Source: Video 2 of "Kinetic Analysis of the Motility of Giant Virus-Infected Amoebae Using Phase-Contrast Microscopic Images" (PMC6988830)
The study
The authors wrote a program, PKA3, that finds and tracks amoebae in ordinary phase-contrast time-lapse images, and used it to compare Acanthamoeba castellanii with and without infection by giant viruses (kyotovirus or hokutovirus).

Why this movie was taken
It is the non-infected control. Amoebae were grown in PYG medium in a 96-well plate and imaged with a 4x objective, one image every 45 s for 36 h (2,880 images). Single panel, no fluorescence. Grey is the phase-contrast image. Red outlines mark detected "particles", which may be a single amoeba, several touching amoebae or debris. Blue lines are particle tracks, made by linking each particle to the nearest one in the next frame. Small numbers give the multiplicity, the program's putative count of cells in a particle. No clock or scale bar is visible in the two frames seen.

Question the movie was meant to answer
How do the number, size, shape and movement of uninfected amoebae behave over the recording?

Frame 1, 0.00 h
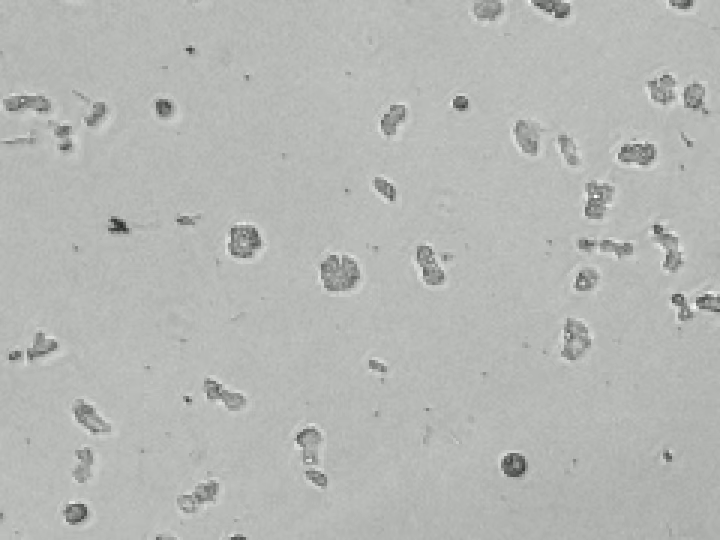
These are uninfected Acanthamoeba castellanii trophozoites, free-living amoebae that crawl over the well floor and feed on the dissolved nutrients of PYG medium. In work on this species, Arp2/3-driven actin assembly pushes out the leading edge and spiky acanthopodia, while myosin II helps retract the rear. A contractile vacuole expels incoming water, macropinocytosis brings in medium, and well-fed cells round up and divide by binary fission, typically every several hours to a day. The recording asks how number, size, shape and movement develop over 36 h without virus, as the baseline for judging infected cells.

The culture starts sparse, with a few dozen cells or small groups and plenty of open floor, so crowding should not yet limit crawling or growth. Most amoebae look attached and spread: many are elongated or irregular, as expected of polarised crawling cells, and some are broad, granular discs. A few are compact, dark and sharply round, which could mean loosely attached, preparing to divide, encysting or dying. Bright spots inside several cells are probably vacuoles, though resolution is coarse. Paired and lobed outlines may be touching neighbours, daughters or single constricted cells; one still frame cannot separate these, or show who is moving.

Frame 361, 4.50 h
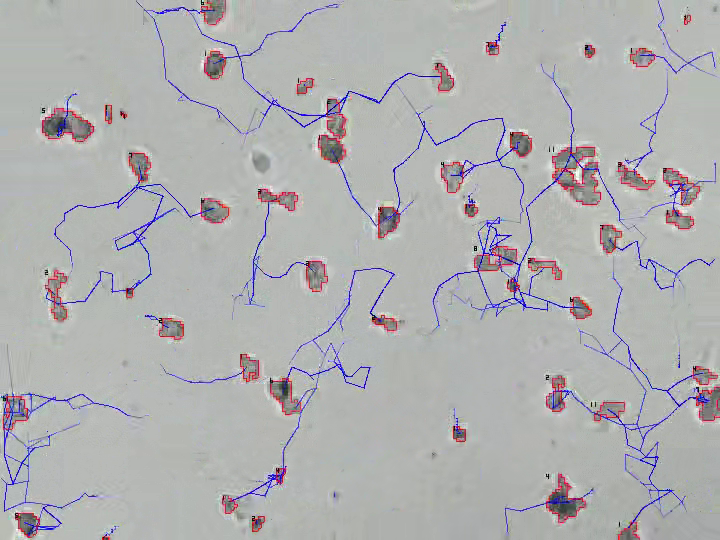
The amoebae are crawling actively and rearranging the whole population, with at most slight growth. Many leave tracks many body lengths long, with fairly straight runs broken by turns and loops. This fits an actin-rich front that persists for a while and is then replaced by a new pseudopod elsewhere, so the cells explore without a shared heading. Their outlines stay irregular, as expected while front and rear keep remodelling.

Contacts between crawling cells look temporary: a tall cluster seen mid-interval has gone by 3 h, and another group now surrounds a small open gap. Sharp zigzags near such groups are probably partly tracking swaps.

Not every body joins in. A sharply round, dark one near the lower edge, present from the first minutes, shifts only about two of its own widths in a little over 3 h while crawling cells come and go beside it. It is probably a thick, attached cell or tight pile without a lasting front. A few compact particles have only short tracks, some pointing the same way, which suggests drift of weakly motile cells or debris. One smooth, pale body at 4.5 h was not there four minutes earlier, so it is probably an unattached, out-of-focus cell floating past.

Outlined particles rise only from about 40 to about 46, and no division can be followed. Cells cross the field edge and clusters hide individuals, so slow proliferation is possible but not shown.

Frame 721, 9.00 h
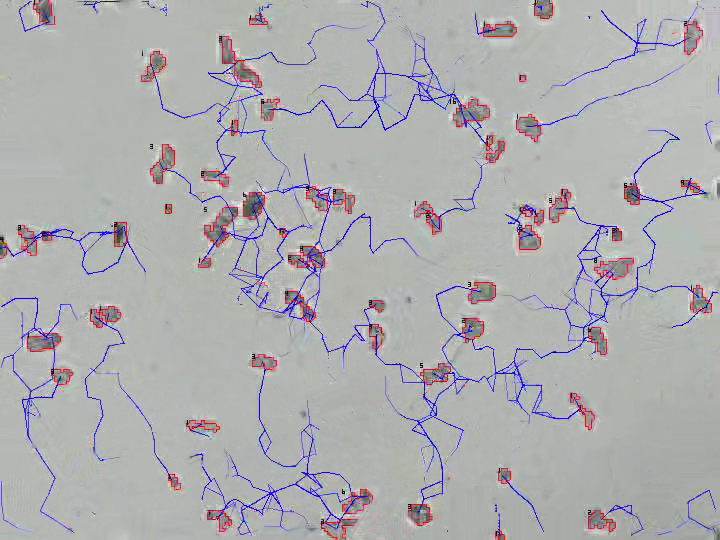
The amoebae keep migrating actively, and the population goes on mixing instead of settling into colonies. Long, turning tracks still cross much of the field, and the clusters and empty areas of 4.5 h have been replaced by others. Groups of ordinary cells form and disperse within about 45 min, so contacts seem too weak to hold moving cells together. The crossing webs of lines inside the new groups again partly reflect identity swaps.

A large, dark, thick body is the exception. Probably the same one throughout, it stays in the upper left part of the field for more than three hours, from 4.5 h to about 7.6 h. It wanders back and forth by a few of its own widths, reaching the left edge and returning, while ordinary cells touch it and leave. It then reaches the left edge at 7.75 h and passes out of view. Such persistence favours a large, poorly spread cell or a tight pile over a chance meeting. Its departure explains much of why thick, dark bodies are less prominent by 9 h; nothing shows it flattening or breaking up. The smooth pale body had vanished within four minutes of 4.5 h, without a newly settled cell in its place, so it most likely drifted on.

Outlined particles are slightly more numerous than at 4.5 h, but counts fluctuate between frames and clumps that split also raise them. Fission is plausible in rich medium, yet no division is resolved.

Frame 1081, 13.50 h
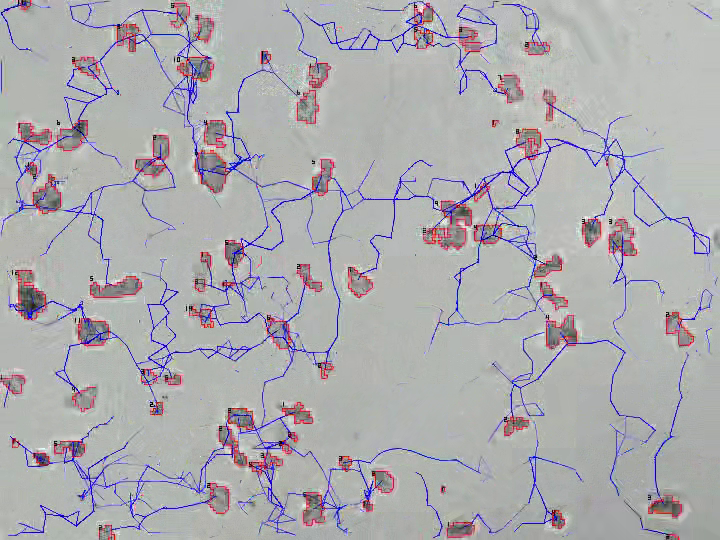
The amoebae keep crawling and mixing, but another thick, dark clump holds together for hours. It is visible near the left side of the field from about 9.75 h and stays near that edge through 13.5 h, shifting by only a few of its own widths, while its outline changes and neighbouring cells come and go. Around 11.75–12.3 h a second dark body lies a short way above it. Probably a few slow or piled-up cells form a core that passing cells touch and leave; a single large, poorly spread cell could look similar. The tangled tracks around it partly reflect identity swaps, so they overstate movement there. Elsewhere, long turning tracks show that crawling remains vigorous.

Outlined particles stay near 50 until about 11 h, jump to about 60 by 11.25 h, dip back near 50 around 12.75 h and recover to about 60 by 13.5 h. Growth and binary fission are a plausible cause of the higher level in PYG, but swings of ten within an hour must come mostly from migration across the field edge and from clumps merging or splitting. No division is resolved.

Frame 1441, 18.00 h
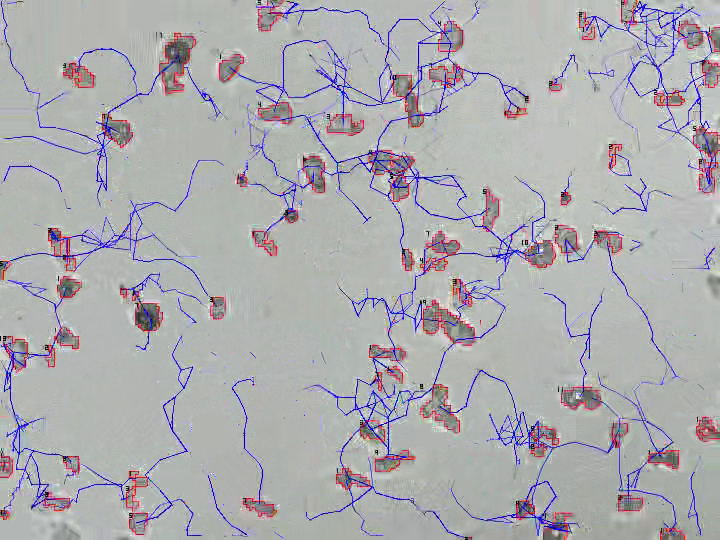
Most amoebae keep crawling and regrouping, while two thick, dark bodies behave differently, persisting for hours and shifting only slowly. The clump noted earlier moves gradually inward from the edge and, after gaining and losing neighbours, is compact and nearly round by 18 h. A second rounded body stays almost in place from about 14.25 to 16.75 h, even when it stands alone at 15.75 h, then moves away. That isolation favours a large, poorly spread cell, or a tight pile, over a chance meeting of passing cells. Multinucleate giants after delayed cytokinesis are one possibility, but in other work they formed when amoebae could not adhere, and none was found among 1,511 cells of an adherent culture [PMC7374626]. No nuclei are visible here, and the program's multiplicity is no direct cell count.

A dense gathering at 15.75 h has largely loosened by 16.5 h, so ordinary contacts still look reversible.

Outlined particles rise from about 60 at 13.5 h to nearly 70 by 16.75 h and then hold near 65, with single frames around 18 h ranging from under 60 to over 70. The lasting gain is therefore small, and migration and merging or splitting of groups mask most of any growth; no division is resolved.

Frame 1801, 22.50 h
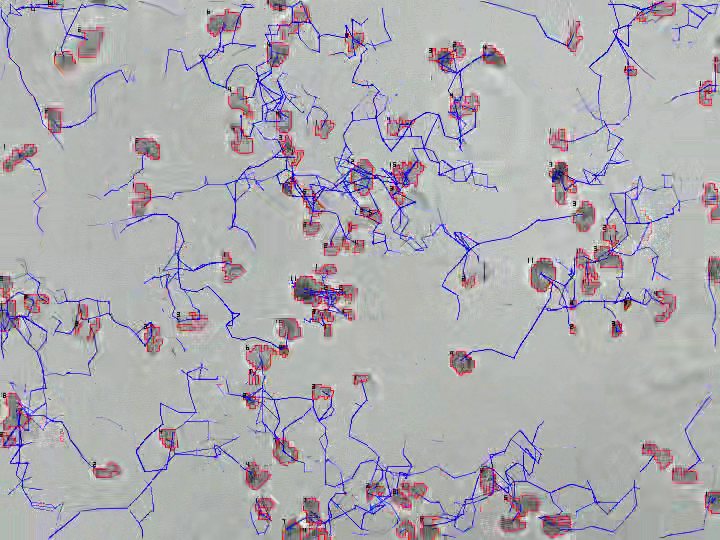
The amoebae still crawl vigorously, and the population swells and then partly thins again. Outlined particles climb from about 67 near 18.25 h to a peak of about 84 at 20.25–20.75 h, fall back to about 65 by 22.25 h, and reach the low 70s around 22.5 h. A rise and fall of this size within four hours mostly reflects amoebae entering and leaving the field and groups splitting and merging. Fission may contribute underneath, but no division is resolved.

The dark, rounded body persists throughout, wandering back and forth by roughly one body width every quarter of an hour within an area a few body widths across. It is slow and weakly directed, not immobile. At 22.5 h several small bodies lie against it. They may be visiting cells or pieces separating from it, as delayed cytokinesis could produce.

A paler body or group holds nearly the same place from 19.5 to about 22 h beneath a tight knot of tracks. Probably it reshapes in place without a lasting front, though shifting outlines exaggerate its movement.

Ordinary gatherings remain reversible: a dense group at 20.25 h and an arched one at 21.75 h both disperse, suggesting that contact alone does not hold cells together.

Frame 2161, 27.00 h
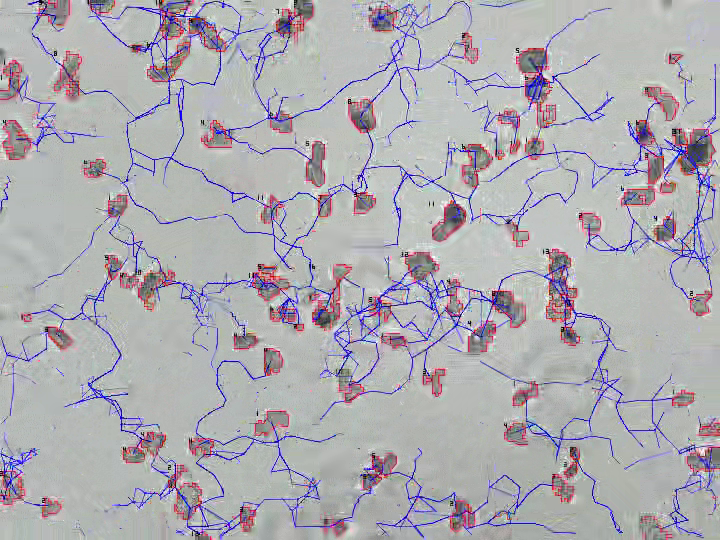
The amoebae remain well spread and strongly motile, while outlined particles rise only modestly. They average in the low 70s until about 25 h, reach about 80 from 25.25 to 26.75 h, and are back in the 70s at 27 h. The typical outline is no larger at the end than at the start of this interval, so cells are not visibly enlarging before a wave of fission. Thick, dark bodies do become more numerous; they may be poorly spread cells, tight piles or touching cells, and no division is resolved.

The small bodies lying against the dark, rounded body have left it by 23.25 h, so they were not held there, although visitors and separating pieces remain indistinguishable. That body keeps wandering locally through about 25.25 h and probably through 27 h.

Another large, dark body stays near the lower edge from 23.25 to about 25 h, then crosses several body lengths up the right side by about 26.5 h, if the same body is seen each time. Such thick bodies can therefore switch from pausing to directed crawling, which argues against dying cells or cysts. A gathering at 23.25 h and another at 25.5 h each loosen within 45 min, so most contacts stay reversible despite higher density.

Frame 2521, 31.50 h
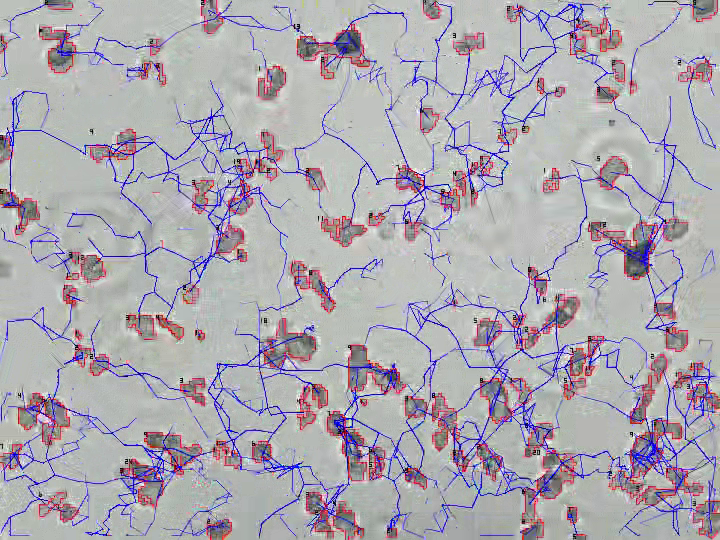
The population is probably still growing by fission. Outlined particles dip to about 70 near 27.25–27.75 h, fluctuate around 75–80 until about 30.25 h, and then climb past 90 by 31.5 h, above every earlier level. The last climb comes within little more than an hour, so arrivals and splitting groups must add to it, and no division is resolved. Many bodies at 31.5 h are small or slender beside a few broad ones. That mix fits growing cells and recent daughters, but fragmented outlines can also produce it.

Crowding has not stopped crawling: long, turning tracks persist, and occupancy is uneven, with one half of the field denser at 31.5 h. Contact still does not hold most cells. Several thick, dark bodies meet at 28.5 h and are apart by 29.25 h, and a tangled group at 29.25 h has loosened by 30 h.

One dark body, probably the same throughout, moves inward from an edge between 30 and 30.75 h, then stays nearly in place while its neighbours change. Another, near the upper left corner, settles at about 30.8 h and then hardly moves at all. Both fit thick cells or piles alternating between crawling and pausing.

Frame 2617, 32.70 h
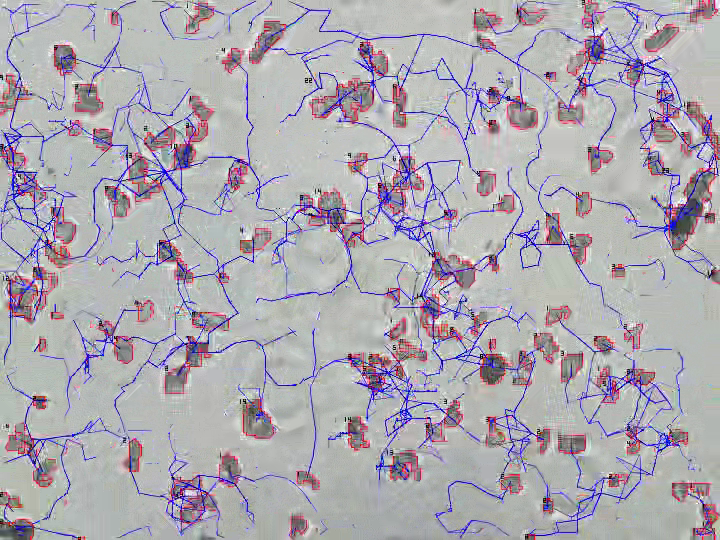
The amoebae keep crawling and exchanging neighbours, and two thick, dark bodies now show the range of their motility. One, probably the same body throughout, travels from near one edge into the interior between 31.7 and 32.3 h, many body lengths in a broadly consistent direction, then turns and stays more local. That fits a polarised actin front lasting about half an hour before reorienting, and argues against a passive pile or a dying cell.

The other stays nearly in place until 32.1 h, then shifts slowly toward the nearby edge and is long and dark by 32.7 h. It may be stretching as it crawls, or touching a second thick body; elongation alone is not evidence of division, and no furrow is resolved.

The denser half noted at 31.5 h has thinned by 32.5 h, and occupancy is more even by 32.7 h, so crowding there was reversible. Particle number fluctuates without a clear further rise, which over 1.2 h says little about proliferation.

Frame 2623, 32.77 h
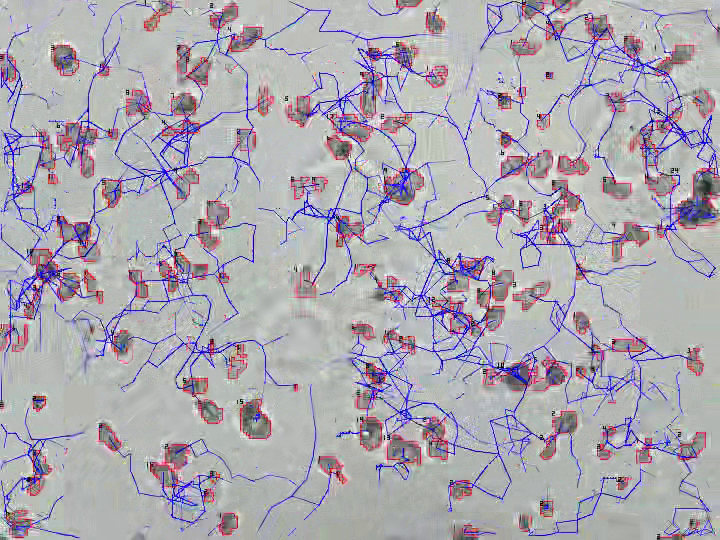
The long dark body near one edge has resolved into two rounded, thick bodies that still lie close together. This makes the second explanation in my last note, two touching thick bodies, more likely than one stretching cell. A late split of one cell, for example delayed cytokinesis, remains possible, but no furrow or bridge is resolved.

Around them the ordinary amoebae have changed neighbours: the broad clump in the upper middle has loosened into several paler cells, while others now gather in an open ring near the centre. Several tracks extend by one to a few body lengths, so contact still does not stop crawling. Speeds read from this short interval are unreliable, because many cells cannot be matched.

Two dark, rounded bodies in other parts of the field hardly shift while their neighbours move, suggesting that thick cells or piles lack a lasting front for now. This interval is too short to judge growth.

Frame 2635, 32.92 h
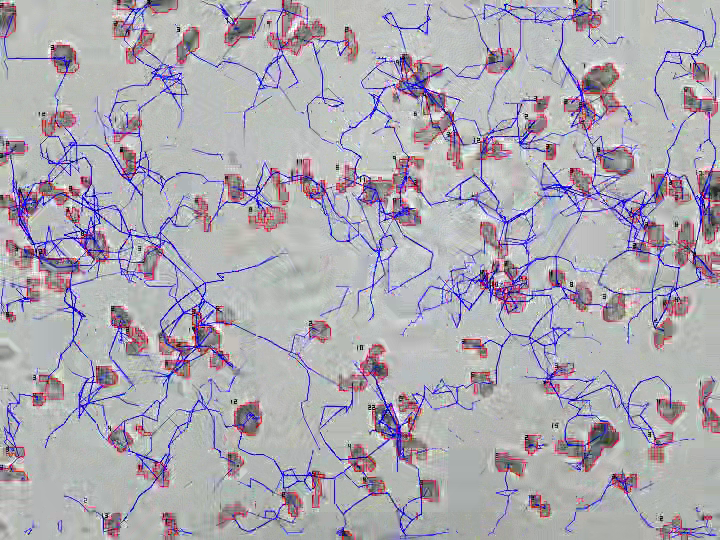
The two thick bodies at the edge shift outward together, and by 32.92 h only part of the dark material remains in view. They stay in contact throughout, so my preference for two merely touching cells is less secure. Adhering cells or daughters still joined after delayed cytokinesis would also travel together, and no bridge is resolved.

A dark body in the lower right interior, probably the same one throughout, moves a few body lengths toward the lower edge within nine minutes and becomes elongated and lobed. This fits renewed protrusion at a front, though a touching neighbour could add to the shape. In contrast, the two rounded bodies in the left half hardly move, so thick cells or piles pause and crawl independently of one another.

Ordinary amoebae quickly exchange neighbours. The central ring shrinks to a smaller knot as cells spread out beside it, while a chain-like group forms near the upper centre. Contacts therefore remain brief, and no division is resolved.

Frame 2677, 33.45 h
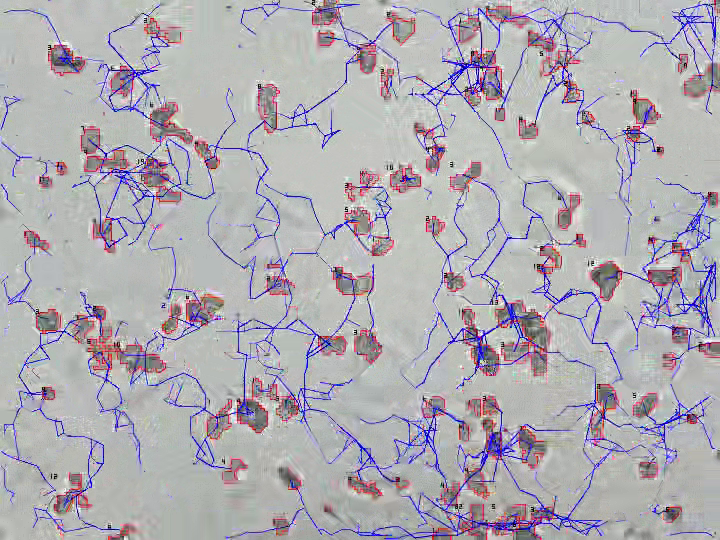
The thick amoebae, or piles, split clearly into movers and resters. The dark body in the lower right interior continues to the lower edge by about 33.2 h and has probably left view by 33.45 h. Its roughly steady heading over some 20 minutes again fits a persistent actin front. Meanwhile the two dark bodies in the left half stay in place for the full half hour while neighbours come and go, so being touched by crawling cells does not set them moving. They may be firmly attached without a dominant front, but nothing here shows why.

The two bodies at the right edge are gone by 33.1 h, so whether they were joined stays open. In the upper right, two thick bodies close up by 33.1 h; one may then travel down the right side and inward, though its identity is uncertain.

Ordinary amoebae have dispersed from the central knot and gather in new groups lower down, with no clear rise in number and no resolved division.

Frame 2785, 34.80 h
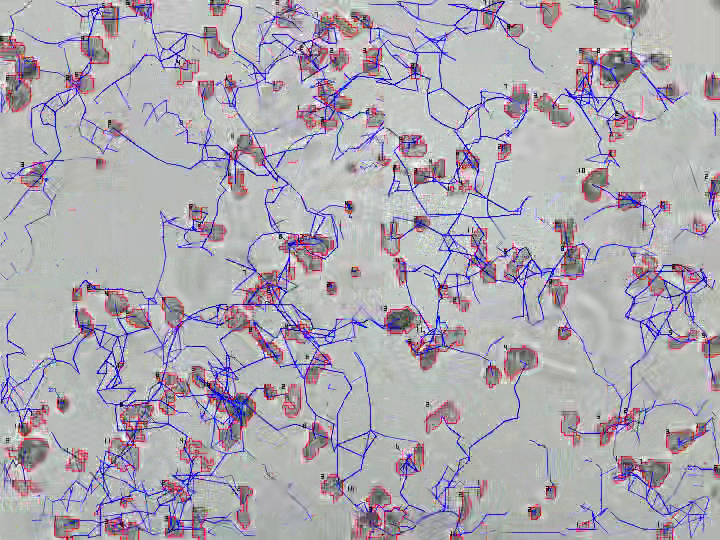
A crawling thick body meets a resting one and leaves again, which shows how weakly even these bodies hold each other. From about 34.06 h a dark body in the lower right interior crosses leftward, covering roughly eight of its own widths in under half an hour. It comes against the lower resting body at 34.5–34.6 h, amid a crowd of ordinary amoebae, then turns up and away and is several widths off by 34.8 h. The crowd partly disperses at the same time. The resting body hardly shifts throughout, so neither a large visitor nor the gathering dislodges it or stays bound to it. The visitor's long, fairly steady run and sharp turn fit a persistent actin front that reorients at the encounter, though whether contact caused the turn is a guess.

The upper resting body, in almost the same spot for more than three hours, moves to the left edge between about 34.2 and 34.4 h, a little over its own width, and stops again. Its long pause was therefore reversible, consistent with an attached cell or pile regaining a protrusive front, although the trigger is not visible.

Several thick bodies on the right show bright interior spots at 33.9, 34.6 and 34.8 h. These could be contractile vacuoles, but gaps between piled cells or phase-contrast halos could look the same.

Ordinary amoebae refill the open upper centre seen at 33.9 h, leaving a new gap on the left. Outlined particles stay near 88 until about 34.5 h and approach 100 by 34.8 h. Arrivals and splitting groups best explain so quick a rise, and no division is resolved.

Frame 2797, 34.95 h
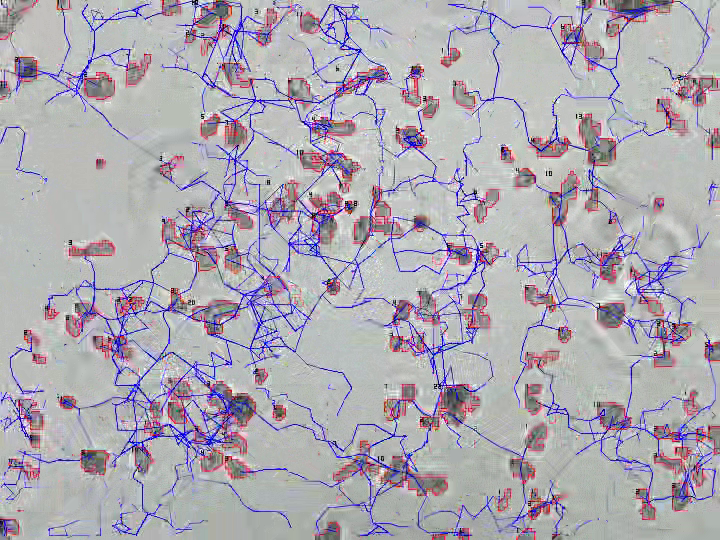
Several thick amoebae, or piles, are crawling at once, each with its own heading. Over nine minutes the large dark body in the upper right moves steadily to the upper edge and partly leaves view. A central one travels several body lengths down and toward the right, and one near the lower left edge moves inward. Such divergent, sustained paths argue against fluid drift and fit separate actin fronts, each lasting at least this long. The central body ends up broader and more irregular, probably because neighbours join it, so its larger outline is not evidence of growth.

The lower resting body in the left half still does not move, although crawling amoebae regroup into a partial ring beside it. Several small, compact particles also hold their positions; they could be rounded cells, cysts or debris.

Ordinary amoebae continue to swap neighbours, leaving open floor behind the departing central body. Particle number shows no clear change, and no division is resolved.

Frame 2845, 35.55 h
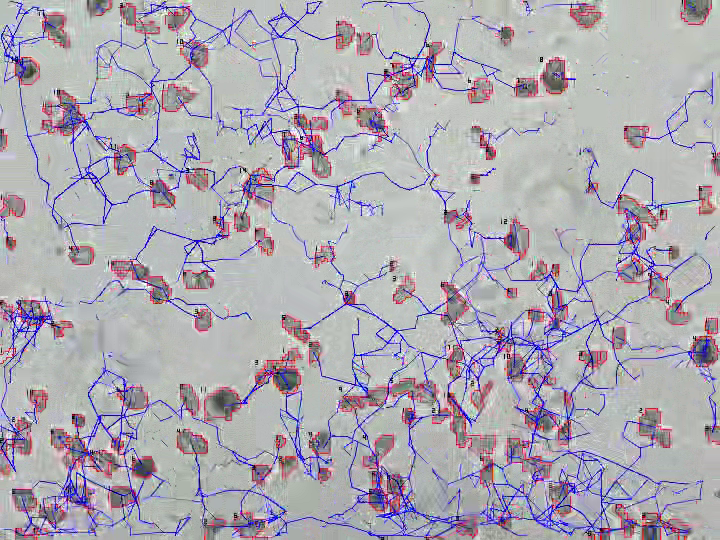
The thick amoebae, or piles, keep alternating between crawling and resting. The central body, probably the same throughout, curves down to the lower edge by 35.15 h, passes leftward through a crowd there, then turns up and inward and ends beside the lower resting body. A path that bends this much over about half an hour fits a front that keeps reorienting, and the crowd does not hold the body back.

The lower resting body stands alone and nearly round at 35.35–35.45 h, then shifts by about half its width by 35.55 h, too little to call renewed crawling. The upper one, which had moved to the left edge, now holds its place there, so its earlier move was a short bout. In the upper right, another thick body drifts slowly upward and rounds up, while one that appears at the right edge stays as neighbours change.

Ordinary amoebae disperse from a tight central gathering by 35.15 h and later become denser toward the lower right. Number shows no clear trend; no division is resolved.

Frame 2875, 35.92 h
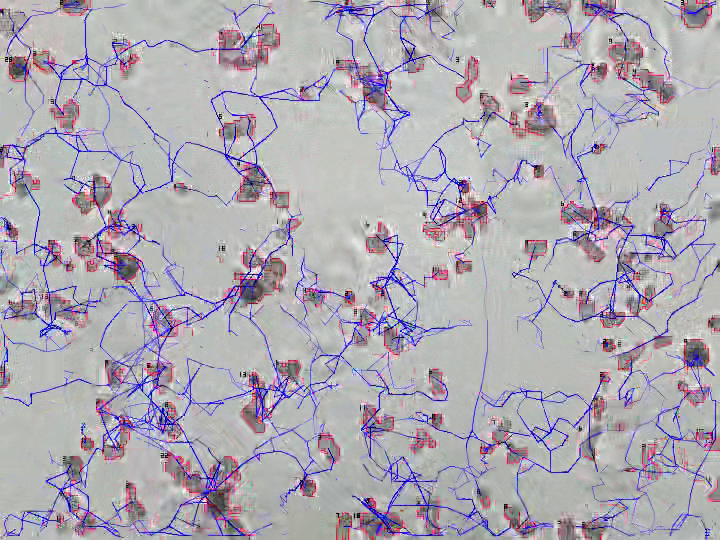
The long-resting thick body in the lower left interior has begun crawling, so its half-width shift at 35.55 h was probably the start of renewed movement, which my last note dismissed. It and the body that had come up beside it both move up and leftward, nearly touch at 35.80 h, then separate. By 35.92 h one lies farther left and the other back toward the centre. Their identities could have swapped at the contact, but neither path stays near the old resting place. Both probably have active actin fronts, and close contact did not bind them. What ended the pause is not visible.

A third dark body moves down and rightward to a crowd near the lower edge, and the upper-right one reverses into a slow downward shift. The bodies at the left and right edges stay put, so each keeps its own timing.

Ordinary amoebae thin out in the lower right and regroup elsewhere. Near the end of recording, uninfected cells remain motile and mostly spread. No clear rise in number or division is resolved.

